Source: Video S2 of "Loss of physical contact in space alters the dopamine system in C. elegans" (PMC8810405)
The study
The authors grow C. elegans in liquid in spaceflight or in simulated microgravity (a 3D clinostat, "3D") and test how dopamine signalling relates to movement and body length.

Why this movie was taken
It compares wild-type N2 day 1 adult hermaphrodites grown for 4 days from L1 larvae under 3D clinorotation, without (top row) or with (bottom row, "+ DA") 50 µM dopamine hydrochloride in the medium. Left panels: grey-scale live views of worms; per the methods, live images were taken in the culture bags by stereomicroscope, and swimming was scored after gently pushing the bag from outside. Right panels: one worm per condition on black, with a 300 µm scale bar; body length was measured on azide-fixed worms by confocal microscopy. There is no fluorescent marker and no 1G control. No clock, frame interval or scale for the left panels is given. It is unsure whether both clips run at the same time; an unchanging panel may be a paused clip.

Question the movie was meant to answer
How do swimming movement and body size compare between clinostat-grown worms with and without added dopamine?

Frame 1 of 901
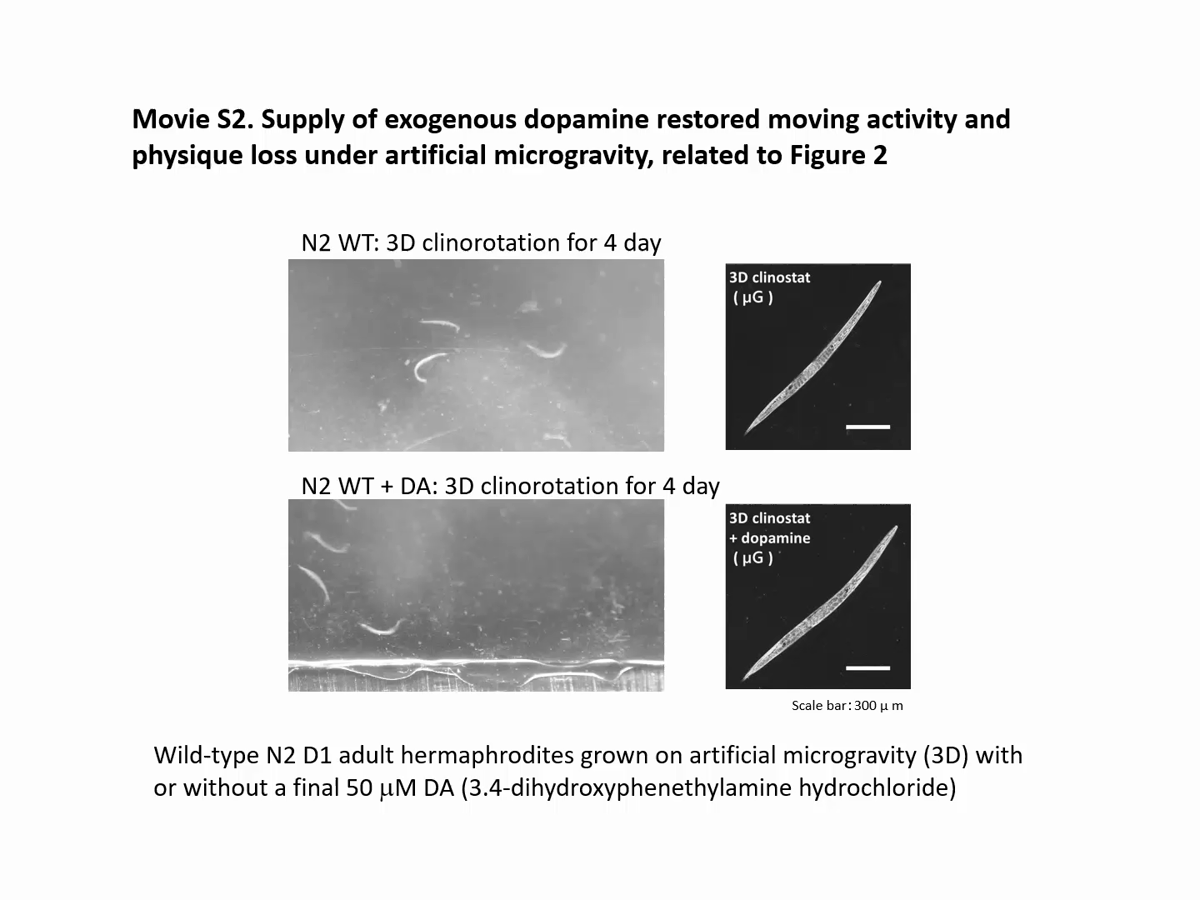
These adult worms swim by bending their bodies from side to side: dorsal and ventral body-wall muscles contract in alternation, driven by cholinergic motor neurons, while GABA neurons relax the opposite side. In healthy adults in water, this makes C-shaped bends that complete a full side-to-side cycle roughly 1.6 to 2 times a second [PMC3969370]. Hermaphrodites have eight dopamine neurons (CEP, ADE, PDE), all mechanosensory; known work shows that they report touch and tune motor output through receptors such as DOP-1 and DOP-3. The idea being probed is that clinorotation lowers dopamine tone, probably because floating worms lose physical contact (in other work, beads in the medium restore dopamine production in the clinostat [PMC13270498]), and that dopamine in the medium compensates during growth from L1.

In both conditions, several worms hold shallow-to-deep C-shaped bends, so their muscles can produce a swimming posture with or without dopamine. One frame cannot separate a mid-stroke worm from a stalled one; bend frequency will decide that. On the right, the dopamine-fed worm is longer by about 7% tip to tip against equal scale bars (roughly 1.49 against 1.40 mm), and about a tenth wider. That fits greater growth, but it is one fixed animal per condition, and without a 1G worm neither animal shows how much size was lost or restored.

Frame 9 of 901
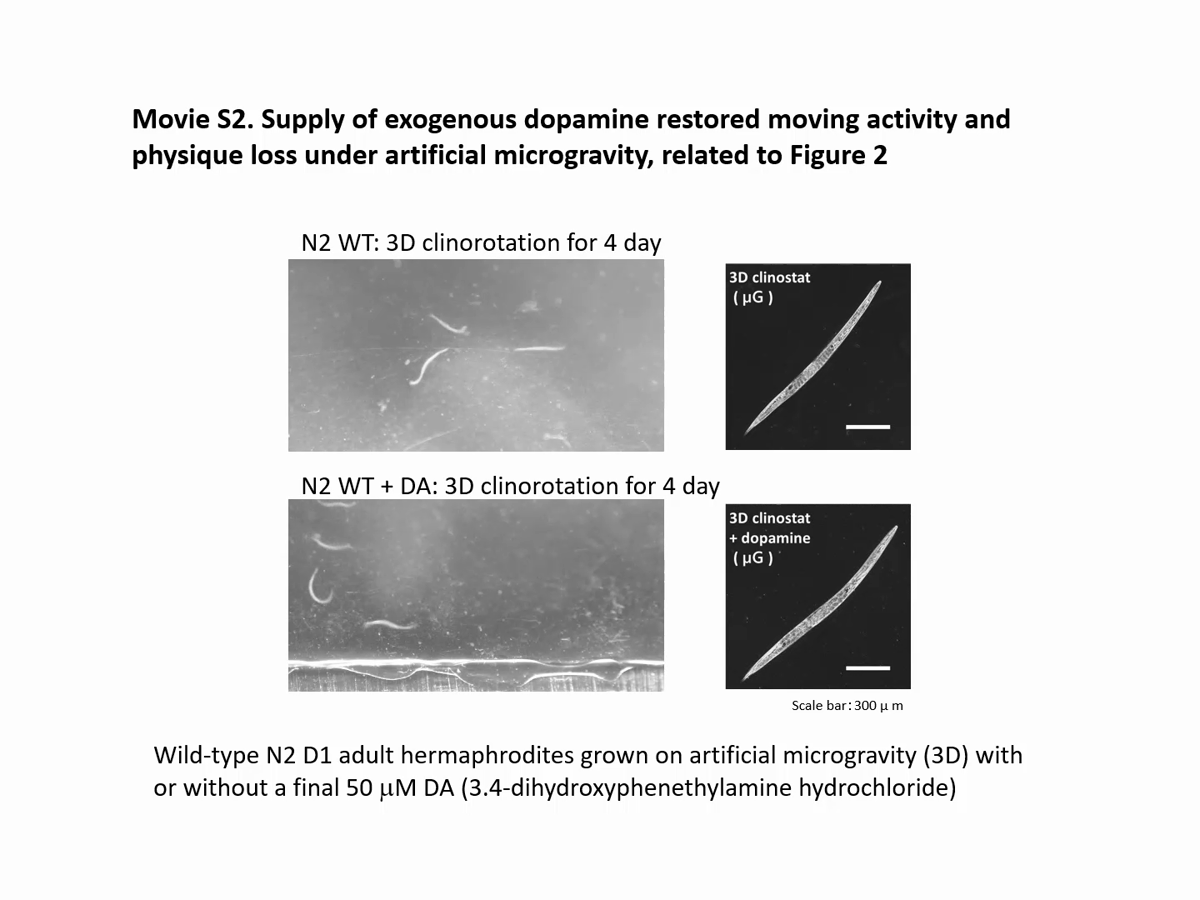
Worms in both conditions are actively swimming, which settles that the bends seen earlier were strokes in progress. Without dopamine, the upper worm passes from a shallow arch through an S-shape to the opposite bend, its lower neighbour opens from a hook into an S, and the third unbends from a U to nearly straight. With dopamine, the worm at the left reverses from a shallow arc to a deep C on the other side, and the lowest worm flips its bend, then relaxes into a shallow S.

The S-shapes show that a new bend forms at one end while the old one persists at the other, so alternating dorsal and ventral contraction travels along the body. From other work, stretch-sensitive B-type motor neurons probably help pass this forward-swimming wave from segment to segment.

The dopamine-fed worms seem to sweep further, but they began at different stroke phases, so this does not yet show a higher bend rate.

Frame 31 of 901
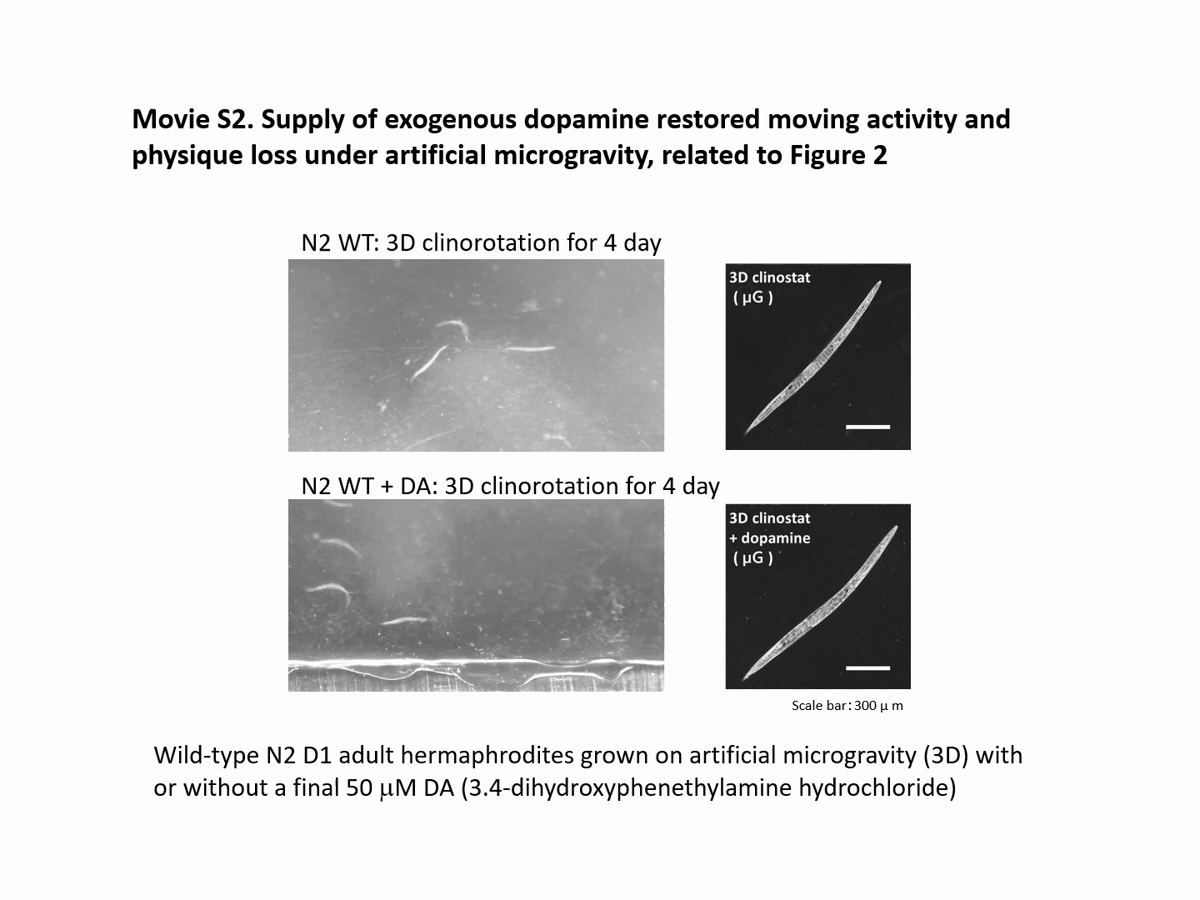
Swimming continues in both conditions, and individual worms differ more than the groups do. The upper untreated worm swings from U to arch twice, ending in a sharp hook; it completes strokes as often as the lowest dopamine-fed worm, which goes from U to arch, back to U and on to nearly straight. The right-hand untreated worm also bends both ways, from straight to a clear arch, through an S to a U and back to straight. Its dorsal and ventral muscles therefore both contract.

The lower-left untreated worm is weaker: its hook slowly opens while the rest of its body stays almost straight, without a full opposite bend. Probably its motor rhythm is slow or the bending wave weakens along the body, though contact with the bag could also restrain it.

The upper and middle dopamine-fed worms reverse their bends too, but both spend the middle of the interval nearly straight before restarting, so dopamine does not make their strokes continuous. With few worms and unmatched clip timing, no difference between conditions is established.

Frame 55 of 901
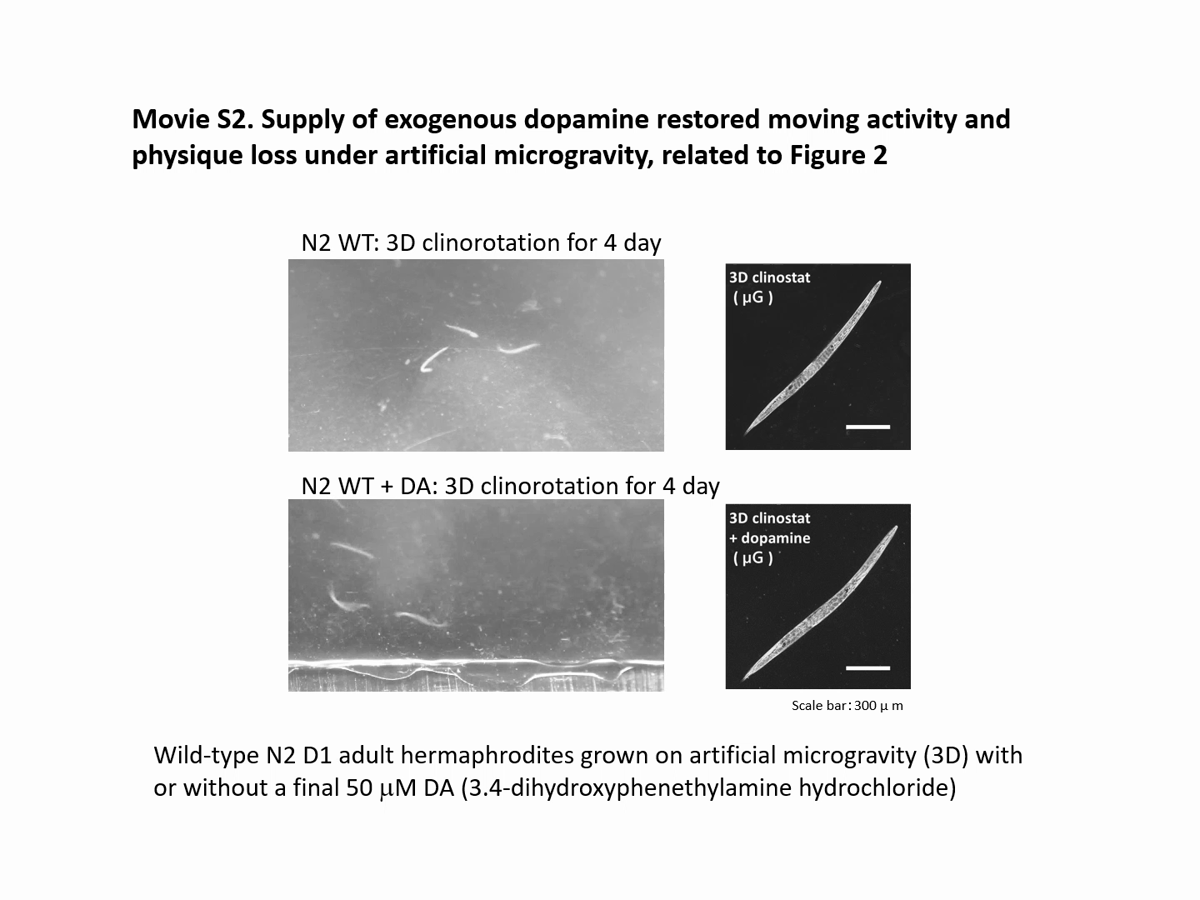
The stronger untreated worms keep a fast two-sided rhythm while the lowest dopamine-fed worm has a lull. The right-hand untreated worm goes from straight to a U, an arch, straight again and a shallow U, so its dorsal and ventral muscles keep alternating. The upper worm flips from hook to opposite U about as fast as the quickest dopamine-fed worm, repeats this, and then lies nearly straight.

The lower-left untreated worm curves, straightens and hooks again at the same end and to the same side. Its rhythm therefore has not stopped, but bending stays mostly local, probably because the wave spreads poorly or contact with the bag restrains it.

With dopamine, the middle worm swings from arch to U, back to arch, and ends in a deep U, while the upper worm also reverses both ways. The lowest, however, stays almost straight for more than half of the interval, longer than one of its own earlier strokes, and then bends again. Bending out of view could mimic such a lull, but swimming with dopamine is clearly not uninterrupted, and stroke speed overlaps between conditions.

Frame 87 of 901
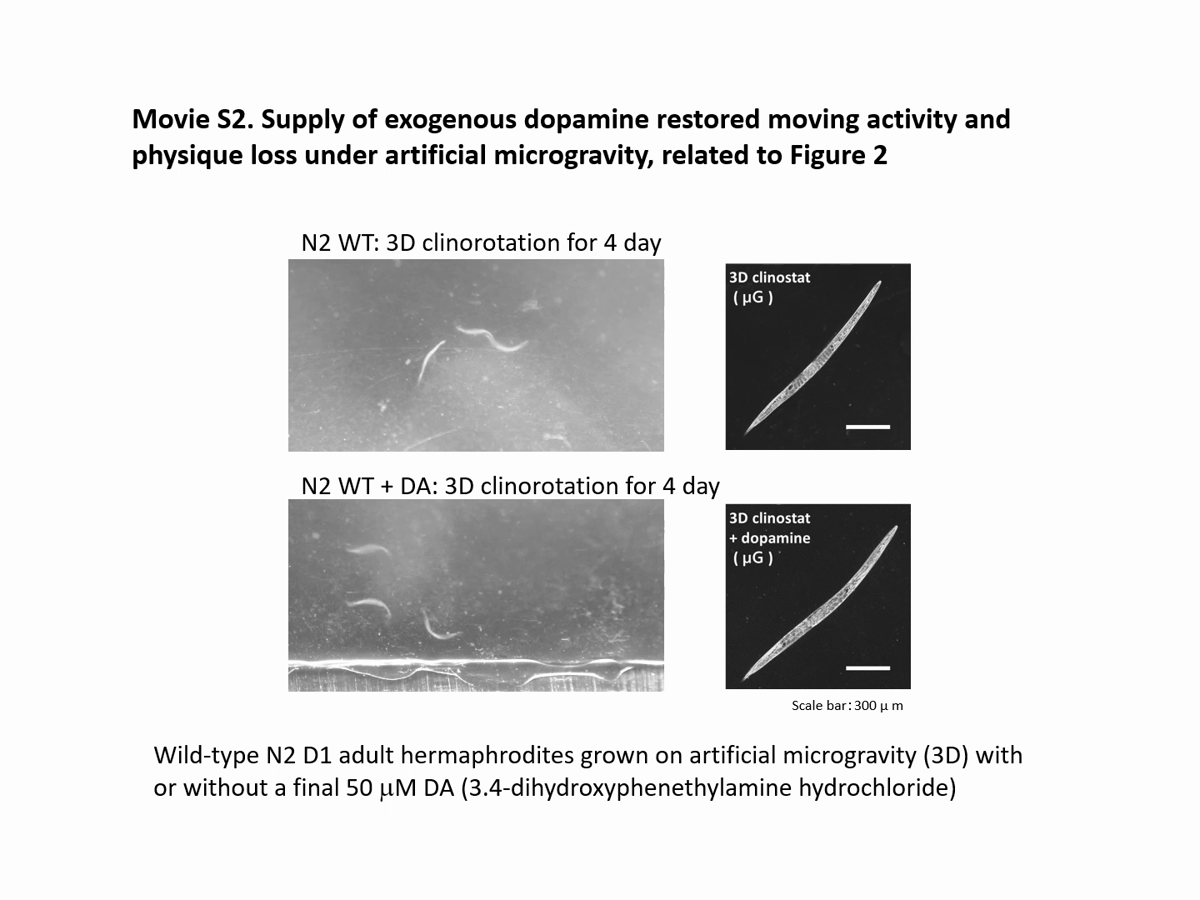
The two stronger untreated worms and all three dopamine-fed worms keep swimming with alternating dorsal and ventral bends, and their fastest strokes still overlap. The right-hand untreated worm flips from a U to an arch about as quickly as the middle dopamine-fed worm, which goes from U to arch and back to U early in the interval. The lowest dopamine-fed worm reverses from U to arch, and later from arch back to U. Growth in the clinostat without added dopamine has therefore not abolished fast motor rhythm in every animal.

The lower-left untreated worm remains the exception. Its terminal hook opens until the body is straight, then it bends again toward the same side, now more along the mid-body. Because the bend is no longer confined to one end, a fixed local kink is less likely; weak drive to the opposite muscles, or restraint by the bag, are possible explanations. Brief opposite bends could have been missed.

The two stronger untreated worms now meet end to end, so the long S is two animals, not one deeper wave.

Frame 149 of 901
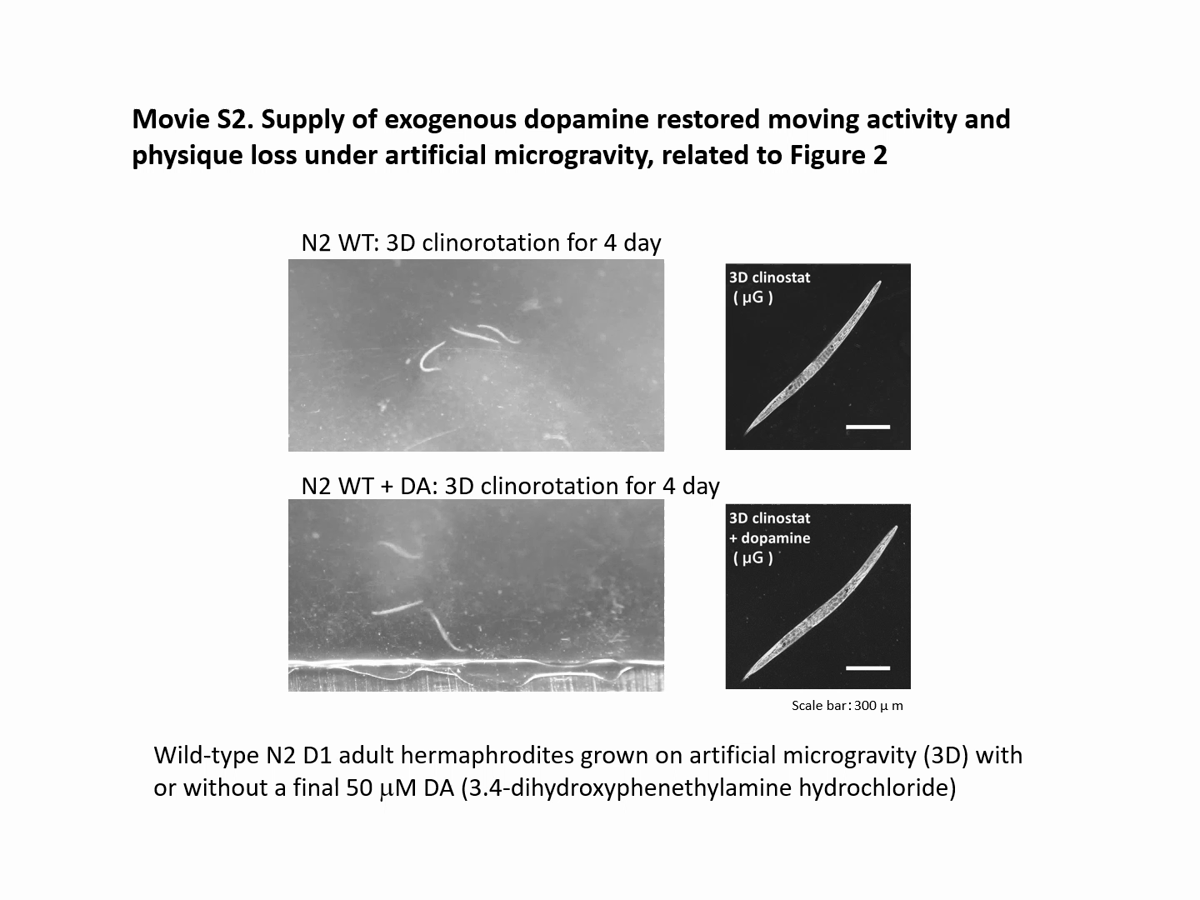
Two untreated swimmers move side by side, seem to match their strokes for a while, and then pass each other. After meeting end to end they overlap, both bend into a U, then both flip to an arch roughly one stroke later, before parting into a nearly straight body and a shallow S. Each keeps its own direction of travel throughout, so they probably exchange places: the worm that arrived from the right now swims on at the left. In other work, closely spaced *C. elegans* can synchronise their gaits because bodies that collide out of phase obstruct each other. That may be happening here, but the match lasts only a stroke or two and could be chance.

The lower-left untreated worm now makes a deep C through much of its body, straightening between bends. This weakens the idea that its wave cannot spread beyond one end, although I still see no clear bend to the opposite side, so uneven muscle drive or restraint by the bag remains possible.

The dopamine-fed worms keep reversing. The lowest starts with a cycle about every 12 frames, matching the untreated pair, but slows to about 25 frames as it swings between a hooked arch and a U, while its middle neighbour keeps the fast rhythm. The slowing is therefore that worm's own, not a general effect of the treatment.

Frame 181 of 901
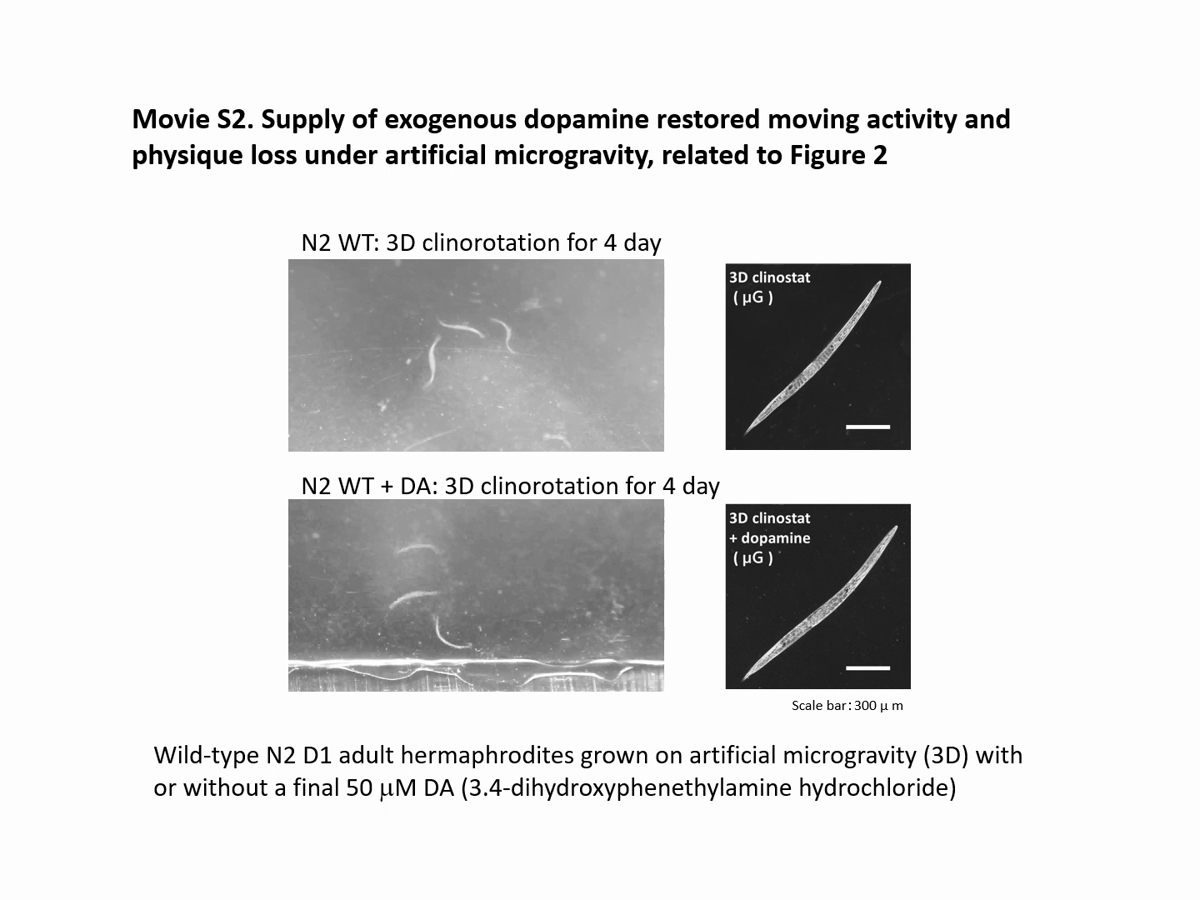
The lower-left untreated worm now bends to both sides, so the muscles on both its dorsal and ventral sides can shorten. Its deep C reverses into a clear opposite curve, returns to the C, and then passes into an S. This corrects my earlier suspicion of one-sided drive: that worm has a working alternating circuit. Earlier opposite bends were probably weak, missed or obstructed by a surface, and the S suggests that its bending wave also travels along the body.

The other two untreated worms drift apart and lose their matched posture: one holds a U while its neighbour is closer to an arched S, before both arch again. Losing the match as they separate fits contact-dependent coordination, but slightly different rhythms would do the same.

With dopamine, the lowest worm goes from U to arched S and back to U, in about the time the lower-left untreated worm takes to reverse and return. The upper two also change from shallow U-like bends to arches. Rhythm therefore still overlaps between conditions, and the weakest untreated animal no longer stands apart.

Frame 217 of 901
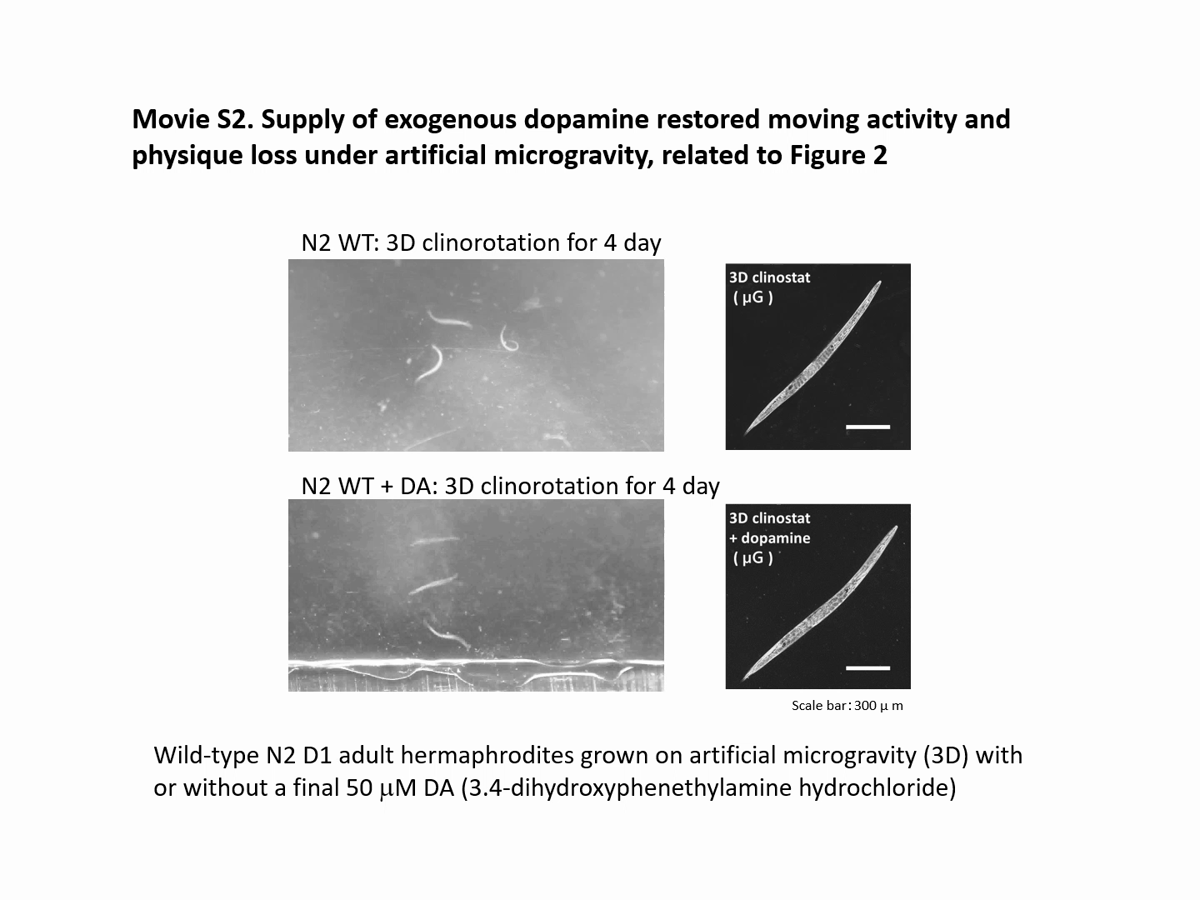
The untreated worms still generate rapid two-sided strokes, and one now bends unusually deeply. The upper worm alternates between an arch and a shallow U about twice, while the lowest dopamine-fed worm completes only about one cycle, from U through hooked arch back to U, then relaxes into an S. The lower-left worm reaches a deep C, lies almost straight for a while and then bends deeply to the same side again, so its rhythm has brief gaps.

The right-hand untreated worm goes from a hooked arch to a J, then tightens that hook almost into a loop while the rest stays fairly straight. Strong contraction at one end, perhaps the start of a turn, could do this; so could obstruction by the bag or bending partly out of view. Its head is not identifiable, so I cannot call it an omega turn.

With dopamine, the middle worm is the quickest in view: it swings between arch and U twice in close succession, then lies nearly straight, while the upper one bends less deeply but still both ways. The fastest animal in this interval is therefore treated, yet the slowest strokes are also shared by the two conditions.

